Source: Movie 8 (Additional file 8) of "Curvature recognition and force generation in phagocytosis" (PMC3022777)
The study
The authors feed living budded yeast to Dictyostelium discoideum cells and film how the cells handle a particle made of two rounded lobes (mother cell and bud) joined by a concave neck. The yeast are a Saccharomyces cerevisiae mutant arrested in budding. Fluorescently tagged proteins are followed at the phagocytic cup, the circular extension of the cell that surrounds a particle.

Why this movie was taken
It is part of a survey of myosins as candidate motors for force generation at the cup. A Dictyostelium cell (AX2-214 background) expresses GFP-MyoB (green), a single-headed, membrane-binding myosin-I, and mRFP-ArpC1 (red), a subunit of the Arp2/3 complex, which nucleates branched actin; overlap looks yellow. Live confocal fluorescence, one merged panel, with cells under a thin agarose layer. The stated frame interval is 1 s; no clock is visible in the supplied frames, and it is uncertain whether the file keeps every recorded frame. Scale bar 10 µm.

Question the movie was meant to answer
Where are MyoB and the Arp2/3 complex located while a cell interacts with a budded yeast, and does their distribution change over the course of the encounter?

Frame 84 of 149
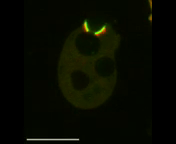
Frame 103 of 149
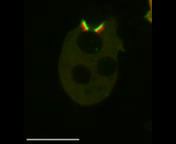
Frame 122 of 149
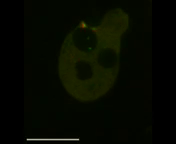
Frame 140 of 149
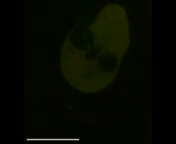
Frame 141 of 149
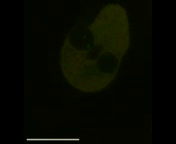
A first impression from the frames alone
Both actin foci fork toward the enclosed lobe just before the cup is dismantled. Through the stall, each wall has MyoB along the hollow and ArpC1 behind it. At frames 110 and 115 both foci become V-shaped. A second arm carrying both proteins turns back along the enclosed lobe while the arm along the hollow shortens, and by 119 only remnants near the bases are left. The near mirror symmetry argues against a chance ruffle. Inference: the assembly zone may flip from the outer lobe to the inner one, so that actin wedged in the neck now faces both lobes, and this may mark the switch from trying to advance to giving up. A weaker arm at the shoulder in frames 26-39 did not lead to release, so the fork alone is not sufficient.

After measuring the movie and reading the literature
Forked motor-protein band at a stalled feeding cup
In one amoeba holding a budded yeast by its neck, the myosin band on each side turned V-shaped shortly before the hold was dismantled, but a stronger V on one side earlier was followed by continued holding, so the V alone does not signal giving up.

An amoeba that has swallowed one lobe of a budded yeast may stall at the concave neck, with MyoB lining the hollow and ArpC1 behind it. The first reader saw both foci become V-shaped before the cup was dismantled and suggested that assembly flips to the enclosed lobe as the cell gives up. Whether forking predicts release needs many stalled cups, and its cause needs 3D imaging with membrane and yeast labelled. Neither can be done here; this is one cup in one cell.

The V is real on 2 of 2 walls. In MyoB it is present from about frame 108 to 116, with a dip of 33-40 grey levels between two peaks against cytosol scatter of about 3. Splices, saturation and general defocus do not explain it. In ArpC1 it is closer to a filled triangle.

The inner arm grows above its earlier level on only 1 of 2 walls. On the left MyoB along the enclosed lobe rises from 10 to 37 and ArpC1 from 55 to 95. On the right MyoB dips from 21-24 to 14-16 and returns to 23-24, while the outer arm falls from 170 to 56, so the fork there is mainly fading.

The earlier right-hand fork, frames 24-41, was two to four times stronger, not weaker. It vanished by about frame 43 and the cup held on for some 60 frames. Of three fork episodes, two (one event) ran into label loss and one did not. A fork alone is not enough.

Wedges touching both lobes, judged by eye with actin or coronin labels, appear in 3 of 5 opened movies: before release, before severing, and in a cup that completes uptake. The best reading, about 60%, is that MyoB outlines the two faces of this usual wedge. Against it, the left gain is real, and during frames 44-100 no V is seen although ArpC1 is thick. Rim tilt remains possible: the bases turn about 16 degrees beforehand and 3-5 more during the fork.

Figure 9a of the source paper displays the fork at 222 s without comment. The text reports loss of both labels before release and, in another cell, no actin incorporation before release. MyoB-over-Arp2/3 layering is known. What is left as new is the measured, unequal, two-armed MyoB layer in this cell. File frames are about 2 s apart (inference).

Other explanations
1. Assembly flips to the inner lobe and marks giving up (first reader). About 12%. FOR: on the left the inner arm rises as the outer falls; 2 of 3 fork episodes, though one event, led into label loss. AGAINST: no net rise on the right; 1 of 3 episodes, the strongest, was followed by holding; a wedge is present in a cup that engulfs (other label); the paper's FRAP found no actin incorporation before a release, in a different cell. No signalling label in this movie, so the switch itself is untested.
2. Rim tilt or particle rotation brings an out-of-plane part of the wall into section. About 22%. FOR: about 16 degrees of rotation beforehand, growing lobe radius, spots appearing inside the yeast, 3-5 degrees more during the fork. AGAINST: most rotation and all radius growth end by about frame 104; cell-wide focus is constant. One plane cannot exclude tilt of the rim.
3. Label piled up at the base as the arms shorten. About 5%. FOR: outer arms shorten at the same time. AGAINST: two separate peaks, not a blob.
4. Compression, saturation or bleaching. Under 1% for green; red two-arm detail is not resolved.

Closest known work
Nearest, opened: PMC3022777 (source). Same cell and proteins; displays the fork unremarked, shows neck wedges, reports loss of both labels before release. Left as new: the measured two-armed MyoB layer, unequal on the two sides, with an earlier stronger one-sided episode, in one cell.
PMC2851664 (opened, passages): MyoB at the front and close to the membrane, Arp2/3 throughout, coronin at the cytoplasmic face, in waves and cups taking up yeast. Same layering; no fork or neck stall in the passages read.
Abstract only: PMC8585483 (Arp2/3 protrusions with myosin 1e/1f constrict targets in macrophages); PMC3991602 (MyoB tail needs membrane- and actin-binding sites to join waves); PMC5154761 and PMC7616836 (actin rings around signalling patches; stalled-wave model). None mentions a fork.

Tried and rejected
An arc measure reaching to +25 degrees from the inner-lobe tangent took in light from the outer arm; replaced by sampling along the enclosed lobe 3-6.5 px from the base. A polar kymograph alone did not separate arms from rotation. Spliced frames, saturation, general defocus and bleaching were checked and rejected as full causes. A first script failed on a missing module. Movie 9 shares the labels but showed no neck stall in sampled frames, so it is no control. Searches found no report of a forked cup. My first description of the right inner arm as flat hid a small dip and rebound, now stated.

